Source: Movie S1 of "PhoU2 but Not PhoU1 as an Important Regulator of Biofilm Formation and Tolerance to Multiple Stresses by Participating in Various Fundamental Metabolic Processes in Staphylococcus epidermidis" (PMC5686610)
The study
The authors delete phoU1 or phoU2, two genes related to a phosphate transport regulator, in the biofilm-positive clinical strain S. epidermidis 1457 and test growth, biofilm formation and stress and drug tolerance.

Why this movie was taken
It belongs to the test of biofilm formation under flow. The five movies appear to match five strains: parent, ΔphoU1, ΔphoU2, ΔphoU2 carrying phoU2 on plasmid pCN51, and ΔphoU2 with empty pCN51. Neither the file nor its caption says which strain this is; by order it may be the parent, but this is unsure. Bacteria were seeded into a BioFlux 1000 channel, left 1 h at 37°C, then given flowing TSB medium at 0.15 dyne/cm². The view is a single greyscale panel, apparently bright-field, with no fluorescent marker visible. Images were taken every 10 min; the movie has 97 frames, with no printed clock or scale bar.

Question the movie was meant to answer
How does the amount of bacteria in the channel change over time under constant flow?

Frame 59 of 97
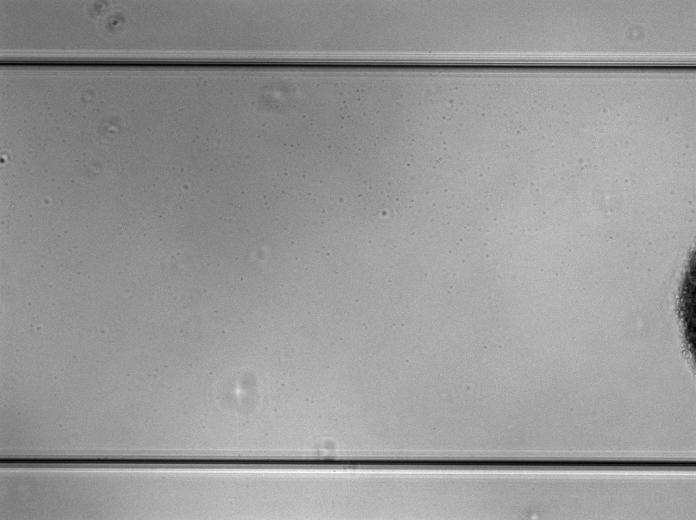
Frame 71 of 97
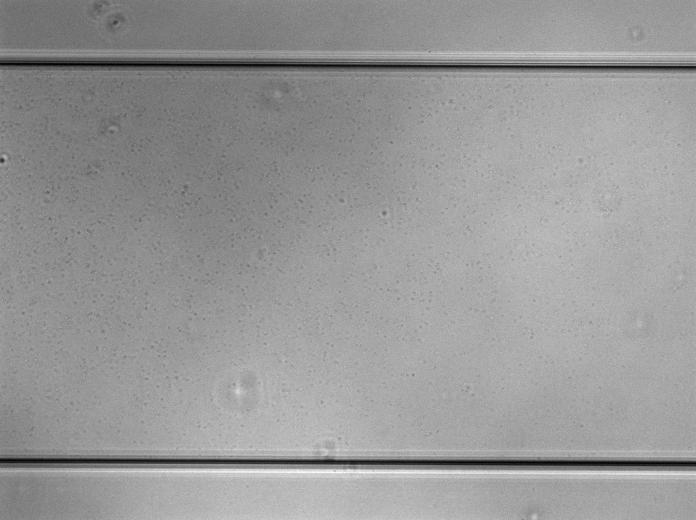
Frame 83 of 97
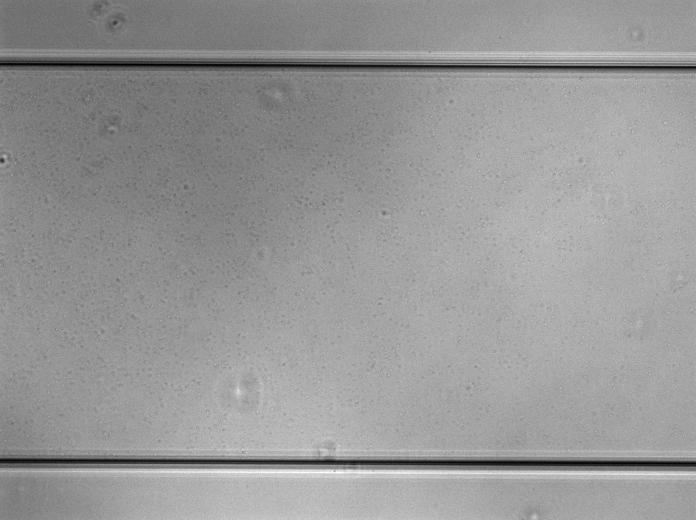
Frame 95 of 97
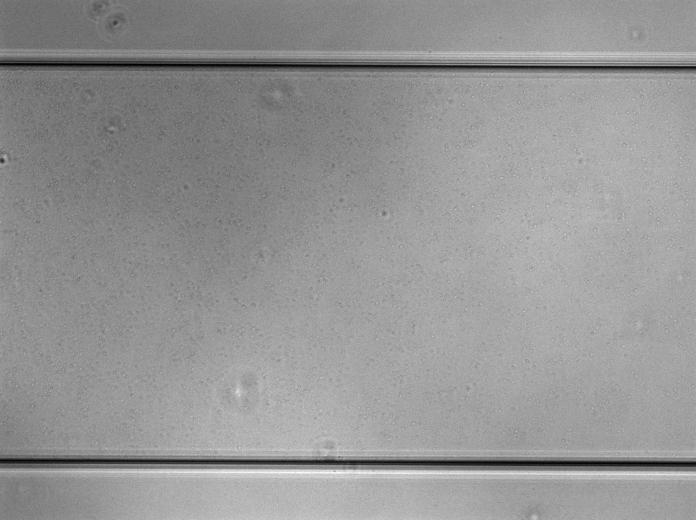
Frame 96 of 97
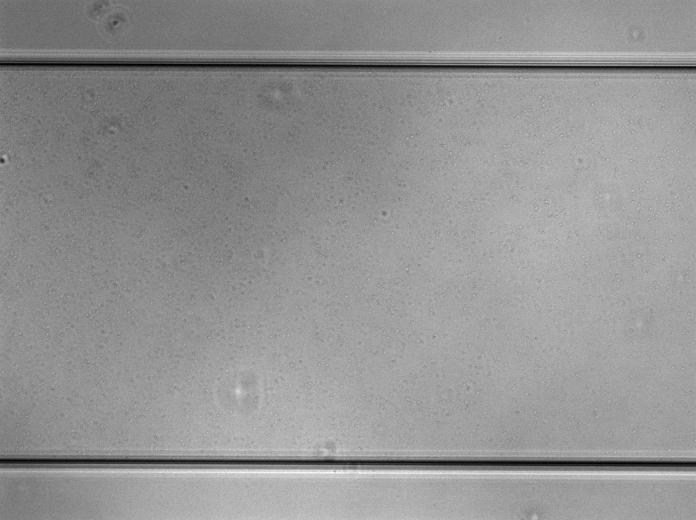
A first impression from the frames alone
Channel stays almost free of attached biofilm for six hours despite a supply of cell-sized specks. Seen: specks become more numerous after the plug leaves, but most cannot be matched after 10 min and no microcolonies form, whereas about 2 h sufficed at the start. Inference: arriving cells are transported or only briefly held. Possible causes are a less adhesive cell state after detachment, a floor conditioned or wiped by the plug, depleted medium, or the absence of the static hour used for seeding. The static hour is a strong simple alternative: attachment during flow may be rare in any state.

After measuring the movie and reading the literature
Flushed channel stays bare though cells pass
In both of the two channels where a solid bacterial plug was flushed out, new bacteria kept appearing over the cleared floor but only about one in ten was found in the same place at the next picture and no new colonies grew up before filming ended; why they do not stay was not tested.

What could not be tested comes first: no movie adds fresh cells under flow, stops flow after clearing, or measures flow or speck height. The cause below is therefore inference.

The main movie, by order the parent, begins with a carpet of cocci left by an hour without flow. They stay put and divide: 90-94% are found again one frame later, and dark objects of 40 px or more rise from 1 to 166 by frame 13. The biofilm then fills the channel and leaves as a plug around frames 57-59.

The observation holds in 2 of 2 cleared channels. In the main movie specks rise from 638 to 1000-1360, but only about 0.11 above chance are found in the next frame. Early cells dimmed to give the same count still match at 0.34-0.49 above chance. Large objects stay at 4-8 in five sampled frames. In the second movie about 2700-3650 specks turn over in the same way, excess 0.08-0.10, and large objects stay at 4-7 in four sampled frames. Attachment is not zero: 1-10 new specks per sampled late frame of the main movie stay at least three frames.

The fourth movie cuts both ways. Its floor was never swept, yet single cells pouring over it match near chance at frames 43-52, so a wiped floor is not needed for turnover. But new clumps appear in its upper field by frame 56 and a large mass follows by frame 74, so colonisation under flow does occur there. In the third movie, new staying specks (2-20 per sampled frame) are as many or more than in the main one, which also speaks against attachment in flow being rare everywhere.

I put rare attachment from moving medium, with the first carpet owed to the static hour, at about 50% for these two channels. A less adhesive cell state is about 20%. Poor growth may add to it: cells left in the half-cleared band stayed, but their dark area did not grow.

Fig. 6 draws the fall to near zero; the text read says nothing of it. The nearest paper opened reports loss without regrowth at low shear for S. aureus in the same device. What remains new is a count of passing, non-staying cells in S. epidermidis: sound but ordinary.

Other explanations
1. Less adhesive cell state after detachment, about 20%. For: biofilm-released S. epidermidis have their own expression pattern (PMC4801823); sm4 shows a floor can be colonised under flow. Against: nothing in the movies measures cell state, and it predicts the same pictures as the main explanation.
2. Spent medium or poor growth of the few cells that do stick, about 14%. For: in the partly cleared band of the main movie left-behind cells mostly stay (match 0.71-0.83, f34-f40), yet fall from 210 to 165, and dark area stays at about 1290-1470 px, while the same band grew from 1441 to 2492 px in the first 7 frames. Against: faster local flow may remove daughters; 11 isolated cells gave a noisy 5.3 to 7.7 px, too few to show arrest; it does not explain turnover.
3. Floor wiped or conditioned by the plug, about 8%. For: floor nearly bare after the plug, and the never-swept sm4 floor is later colonised. Against: single cells in sm4 turn over as fast at f43-f52.
4. Specks not at the floor, or flow nearly stopped or unknown, about 6%. For: late specks are faint in main. Against: sm2 late specks are less faint (8.7 against 11.6 early) and turn over too.
5. Detection artefact, about 2%. Against: the dimming control, main movie only.

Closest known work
Nearest: PMC12844980 (opened). S. aureus in BioFlux with TSB, in growth, exodus and regrowth phases; at 10 s^-1 no regrowth was detected at any of four nutrient levels. Same: device, medium type, low shear, loss without regrowth. Differs: species, high residual coverage in some conditions, a 10 h window, no plug clear-out or count of passing cells in the passages read.
Left as new: only the count in S. epidermidis that cells keep arriving over a plug-cleared floor and turn over, in 2 of 2 cleared channels.
PMC6637047 (opened): S. aureus microcolonies can block a whole channel or detach and go downstream; no later recolonisation in the passages read.
PMC10383686 (opened): E. coli; shear can limit first attachment by transport alone, washing out sedimented bacteria. Same idea, other species and surface.
PMC5064449 (opened): S. epidermidis including 1457 in BioFlux with 1 h adhesion before flow; no clearing result in the passages read.
PMC4801823 (opened): biofilm-released S. epidermidis differ in drug tolerance and expression; no re-attachment under flow in the passages read.

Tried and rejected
- First spot count and frame correlation included channel wall and gave falsely high stability; replaced by wall-free counts.
- Loss of focus after the plug: upper wall edge kept, lower one somewhat softer; a slight change is not excluded.
- Faint specks blinking in and out of detection: dimmed early cells match well above late specks.
- Motion streaks as a sign of flow: the autocorrelation is nearly round, uninformative.
- Long-lived late marks as growing colonies: in the 40 entries printed, no consistent growth.
- Single-cell growth in the partly cleared band: 11 isolated cells, too few.
- My earlier statement that sm4 biomass grew only around existing clumps: wrong. New clumps appear in its upper field by f56; the probability of the main explanation is lowered from 65% to 50%.

